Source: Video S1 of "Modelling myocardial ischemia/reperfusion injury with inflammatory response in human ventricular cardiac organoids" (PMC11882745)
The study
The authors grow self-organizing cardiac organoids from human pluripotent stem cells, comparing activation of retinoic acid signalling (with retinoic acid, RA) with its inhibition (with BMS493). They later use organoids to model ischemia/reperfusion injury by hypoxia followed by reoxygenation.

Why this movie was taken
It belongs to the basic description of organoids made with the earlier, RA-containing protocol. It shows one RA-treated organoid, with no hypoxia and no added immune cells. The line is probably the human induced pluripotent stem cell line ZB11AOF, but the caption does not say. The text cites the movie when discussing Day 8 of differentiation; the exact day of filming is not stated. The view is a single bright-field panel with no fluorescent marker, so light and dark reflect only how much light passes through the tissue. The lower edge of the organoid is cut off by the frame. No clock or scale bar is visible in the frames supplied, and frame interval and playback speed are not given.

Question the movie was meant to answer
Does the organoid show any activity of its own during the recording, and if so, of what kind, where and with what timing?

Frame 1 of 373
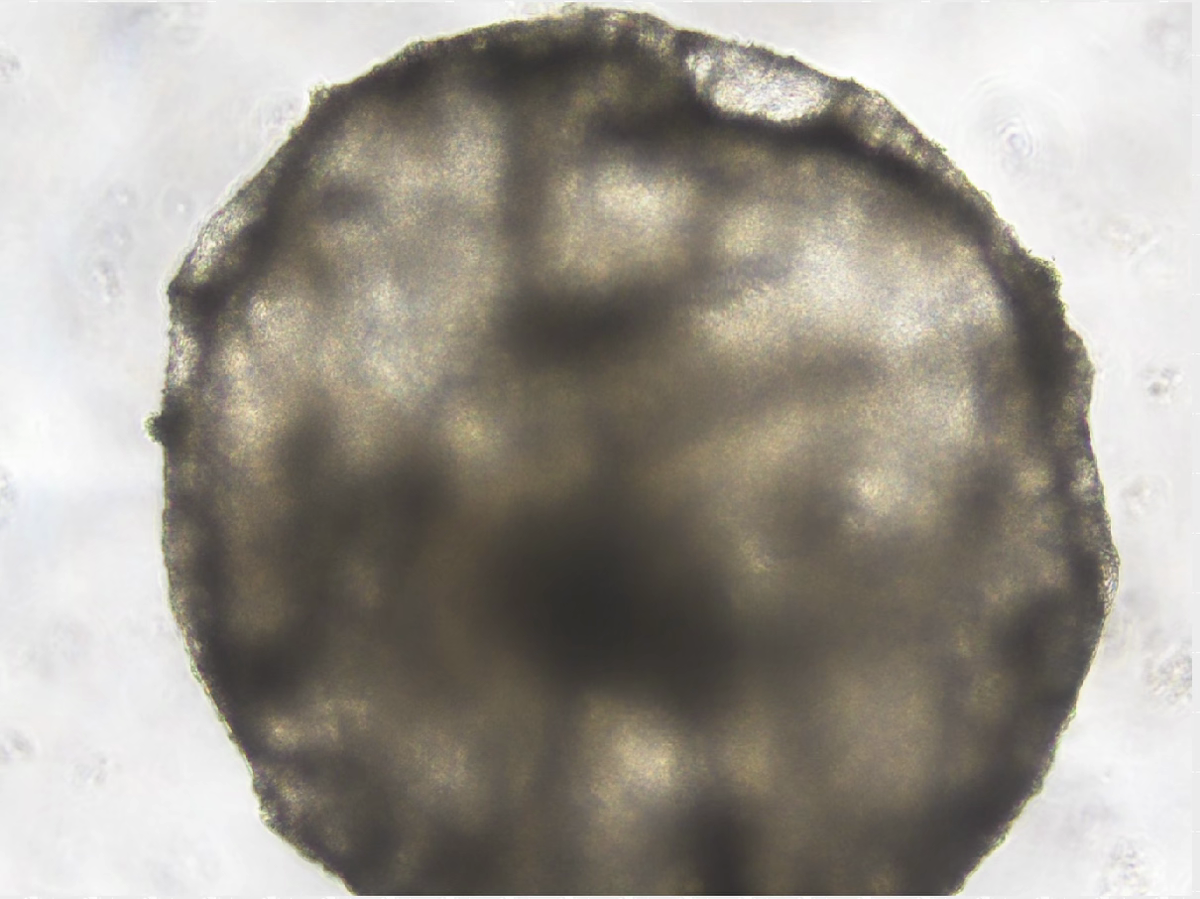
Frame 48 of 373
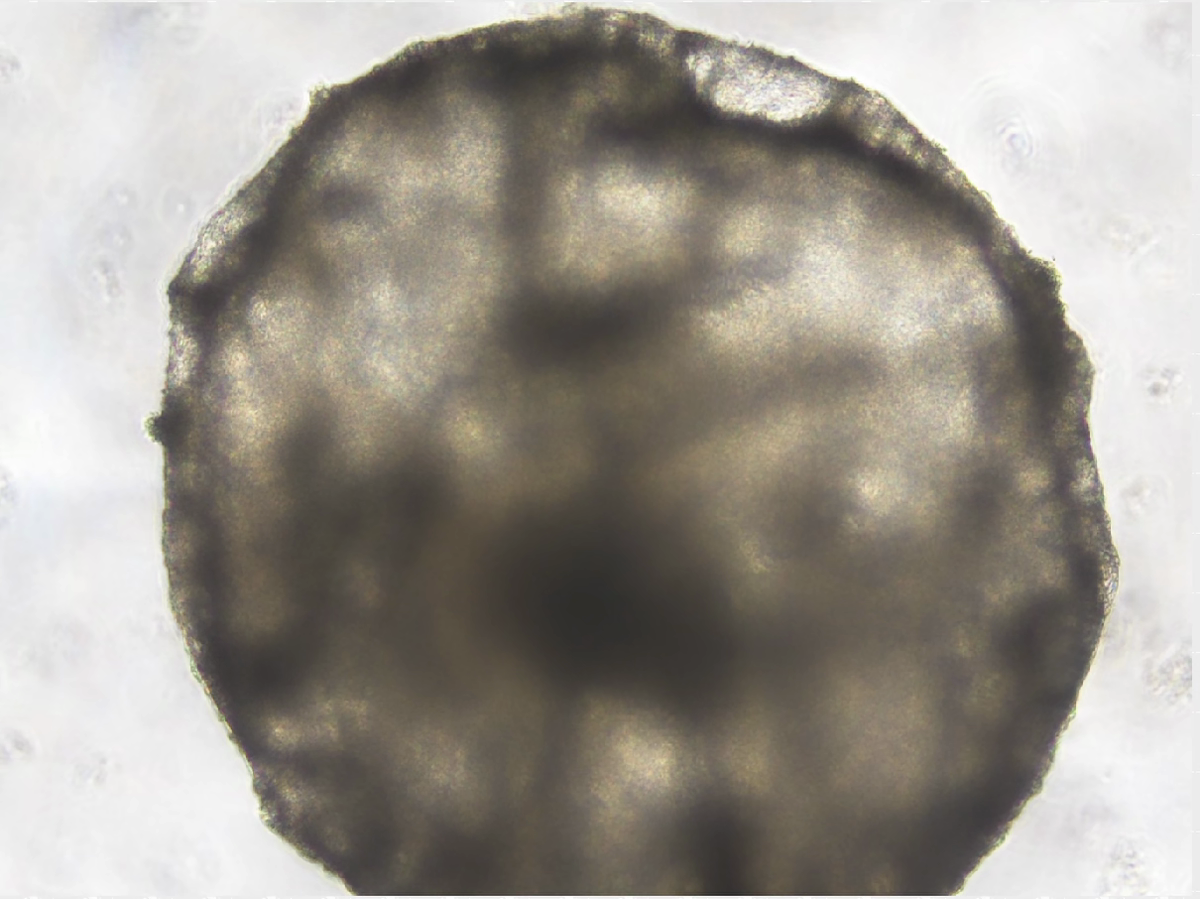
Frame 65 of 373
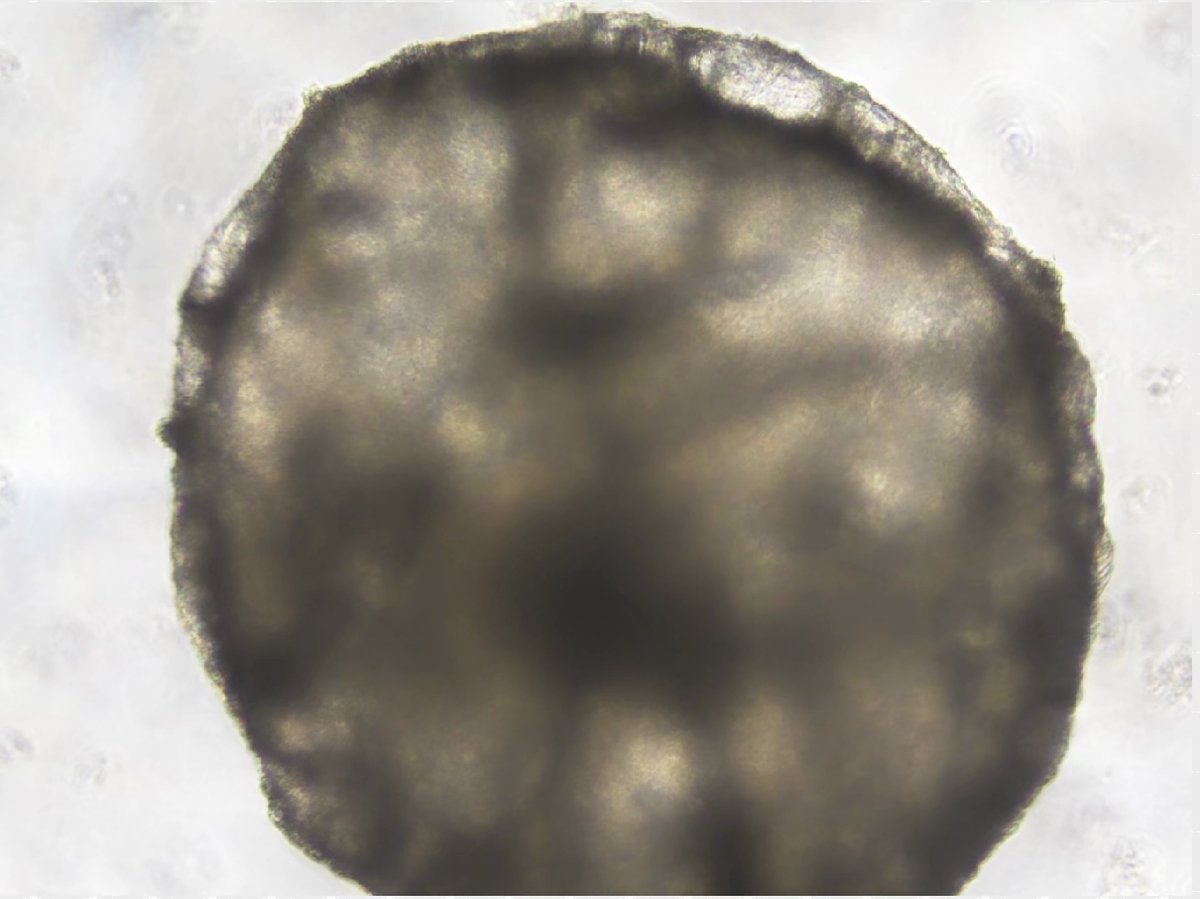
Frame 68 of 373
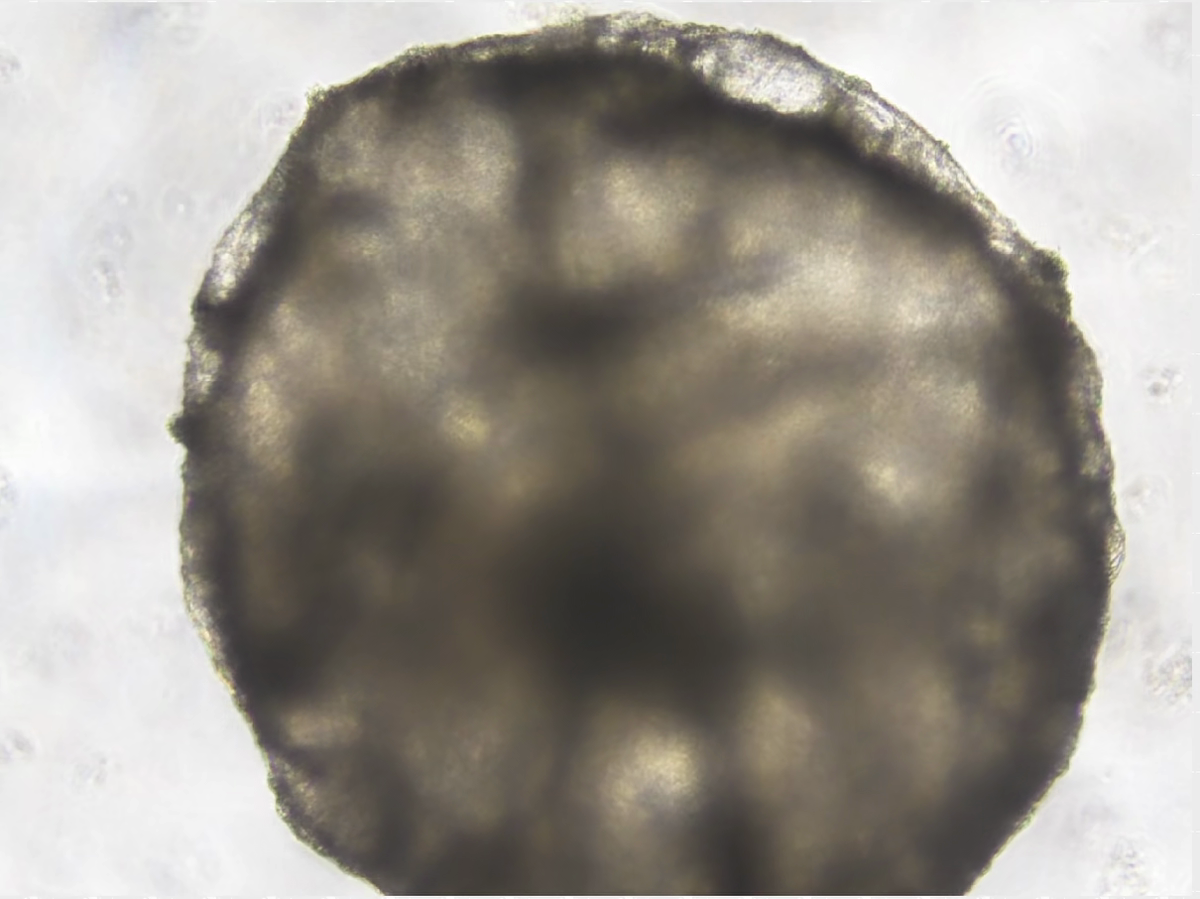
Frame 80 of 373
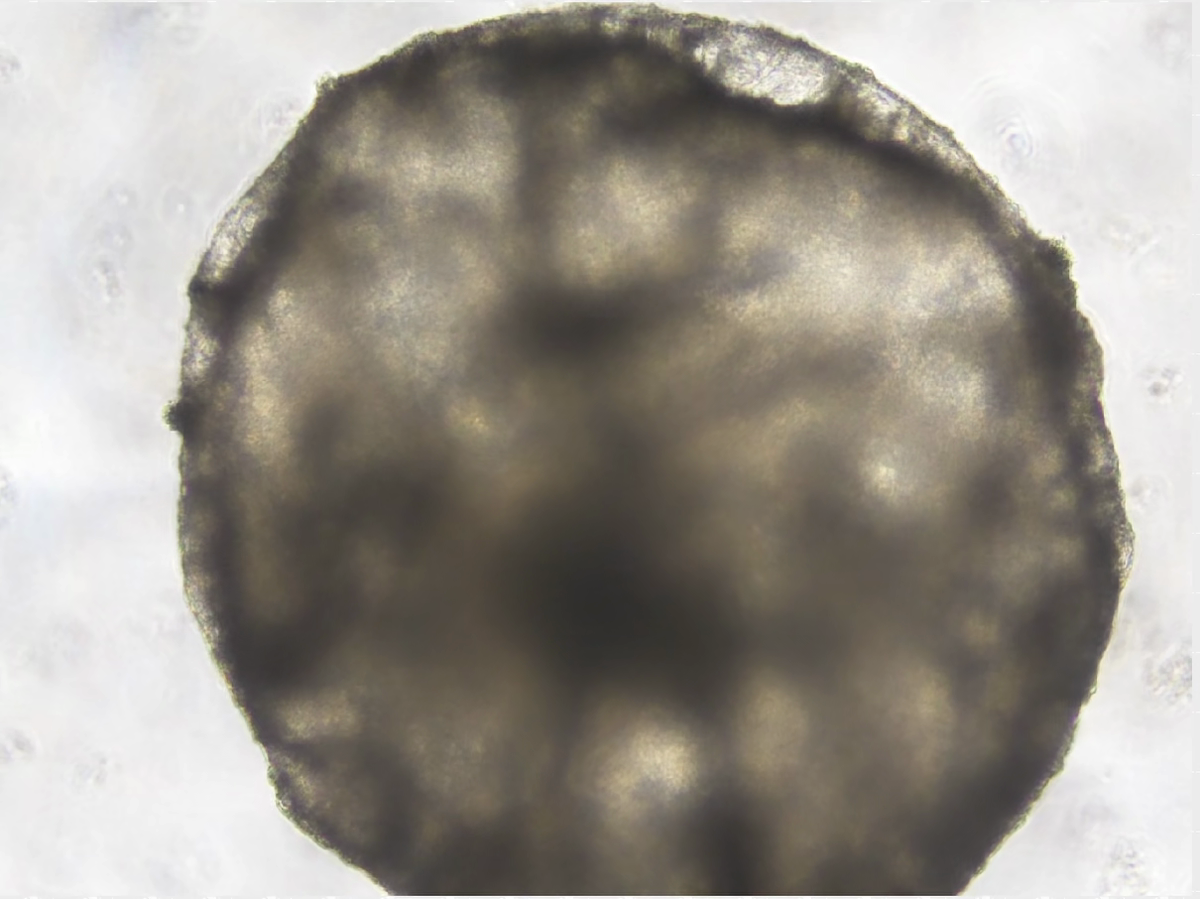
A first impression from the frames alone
The rest before the first beat is about twice as long as the later rests, so the rhythm may be less regular than three beats suggest. Seen: from frame 1 to 58 the organoid already has its resting outline and interior, and no settling is visible. After the two later beats that can be followed, settling takes about 90 frames (to near frames 150 and 270), leaving only about 30 frames of true rest before the next onset (180, 303). If a beat had come about 121 frames before frame 59, frame 1 would be about 63 frames after its onset. At that stage (near frames 122 and 243) the organoid is still visibly displaced and creeping back. Inference: if the preceding beat recovered like these, the previous interval was at least about 148 frames. Otherwise there was no recent beat. This suggests bursts with pauses, an occasional dropped or blocked beat, or a disturbance when filming began. It qualifies the summary's claim of a regular rhythm. Held or duplicated opening frames are an alternative.

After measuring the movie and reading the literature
Lab-grown heart tissue paused before first filmed beat
One filmed heart organoid was already fully relaxed when its movie began, so its previous, unfilmed beat was probably at least 150-160 frames before the first filmed one, against 121 and 123 frames between filmed beats; the clip cannot say why.

What cannot be tested comes first: this clip holds one organoid, three beats and one rest cut off at its start. It can show that the rhythm was probably uneven once; it cannot show why, or whether it happens again.

A chambered heart organoid squeezes fast and relaxes slowly, so how far relaxation has run tells how long ago the last beat was. The first reader saw that the organoid is already relaxed in frame 1, and argued that the beat before the movie lay further back than regular spacing allows.

The pixels agree. Beats start at frames 60.6, 181.4 and 304.5, intervals 120.8 and 123.1. In both complete cycles the tissue creeps back and reaches its plateau about 88-94 frames after onset. With a regular rhythm, frame 1 would resemble frames 122 and 243, which score 0.93-1.05 on a relaxation scale; it scores 0.004, and the whole opening stays within 0.006 of zero. When I hid the known intervals, the same method returned 121.6 and 122.4 (2 of 2). In 5 of 5 overlapping image regions the bound on the unseen interval is 156 frames or more, and about 150 by the plainest criterion. All this assumes that the unseen beat relaxed like the three filmed ones, which are nearly identical.

Held opening frames are unlikely: none is an exact duplicate, and grain decorrelates from 0.93 to 0.58, whereas really held frames in Video S2 give 0.999. Against this, the opening is the quietest stretch of a compressed file, so partial holding remains possible. No splice is visible at the first beat.

Cause is open. In Video S2 an earlier interval of about 97-99 frames (up to 104 by poorer matches) precedes 90, 88, 86 and 87, which suggests a rate still settling when filming starts; Video S3 cannot be tested. S1's two filmed intervals lengthen slightly, which speaks against a simple warm-up. A dropped beat, bursts, or disturbance all fit. The first beat is no stronger after its longer rest.

The paper reports no rhythm for this movie; Fig. S2I plots one interval per organoid for control and H/R groups only. Uneven spontaneous intervals in human stem-cell-derived heart clusters are well known, nearest PMC6773847. What is left is a modest caution about one organoid: 'regular' rests on two intervals, and a longer one probably preceded them. Recordings of many minutes, with and without continuous light, would decide.

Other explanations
1. Held or duplicated opening frames (about 5%): against, no exact duplicates, steps do not die away, grain decorrelates with lag, unlike S2's really held frames. For, it is the quietest stretch and the file is heavily compressed.
2. Splice of a rest clip to a beating clip (about 3%): against, no jump at frames 57-60 and matching onset steps. A cut within identical rest could not be seen.
3. Preceding beat weaker or shorter, so that it settled sooner at a regular interval (about 5%): cannot be tested; against, 3 of 3 filmed beats are nearly identical.
4. Dropped or blocked beat (interval near 242 frames): allowed by the bound; no partial twitch seen in frames 1-58 in the visible part, but the lower edge is out of frame.
5. Bursts with pauses: allowed; nothing in two near-equal intervals shows bursts.
6. Disturbance or light at filming start: allowed; background shift at most 0.04 px in sampled opening frames, so no movement of the stage continues, but an earlier disturbance would leave no trace.

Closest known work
Nearest: PMC6773847 (opened, passages): untreated human ESC and iPSC cardiomyocyte embryoid bodies show beat rate variability in MEA recordings, in line with the cited Mandel 2012. Same: uneven spontaneous intervals in untreated human clusters. Differs: electrical, many beats, not chambered organoids. Left as new: only that one RA-treated chambered organoid probably had one such longer interval, read from relaxation phase.
PMC6403385 (opened, passages): short- and long-range inter-beat variability in hiPSC-CM aggregates; long recordings.
PMC12900431 (opened, passages): spontaneous frequency of hiPSC-CM spheroids varied about 18.5% over about an hour or more; slower timescale.
PMC4710702 (opened, passages): spread of inter-spike intervals as disorder index; calcium, plated clusters.
PMC8178324 (opened, passages): video-measured interval CV in hES-derived clusters.
PMC5618030 (opened, passages): video beat tracking in cardiac organoids; heart rate only in the passages read.
No paper found in eight searches of titles and abstracts reports a start-of-recording pause in such organoids; the search was limited.

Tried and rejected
Whole-ROI phase correlation jumps between solutions during beats; used only for drift. Step-threshold onset finding double-counted in Video S3; replaced by fixed-threshold crossing. A polyfit crash was rerun without it. Slow directional creep in frames 1-58: none consistent. Resting picture shifts after each beat (1.56, then 1.43 grey levels) in a pattern unrelated to relaxation (0.04); cannot date the earlier beat. Stronger beat after the long rest: not found. Phase matching 25-30 frames before onset fails on known intervals (141-147 for true 121-123), so such matches, including the 143-162 and 169-174 values from the opening, were not taken as estimates. Own-rest reference hiding an offset: checked against the later rests, no offset.

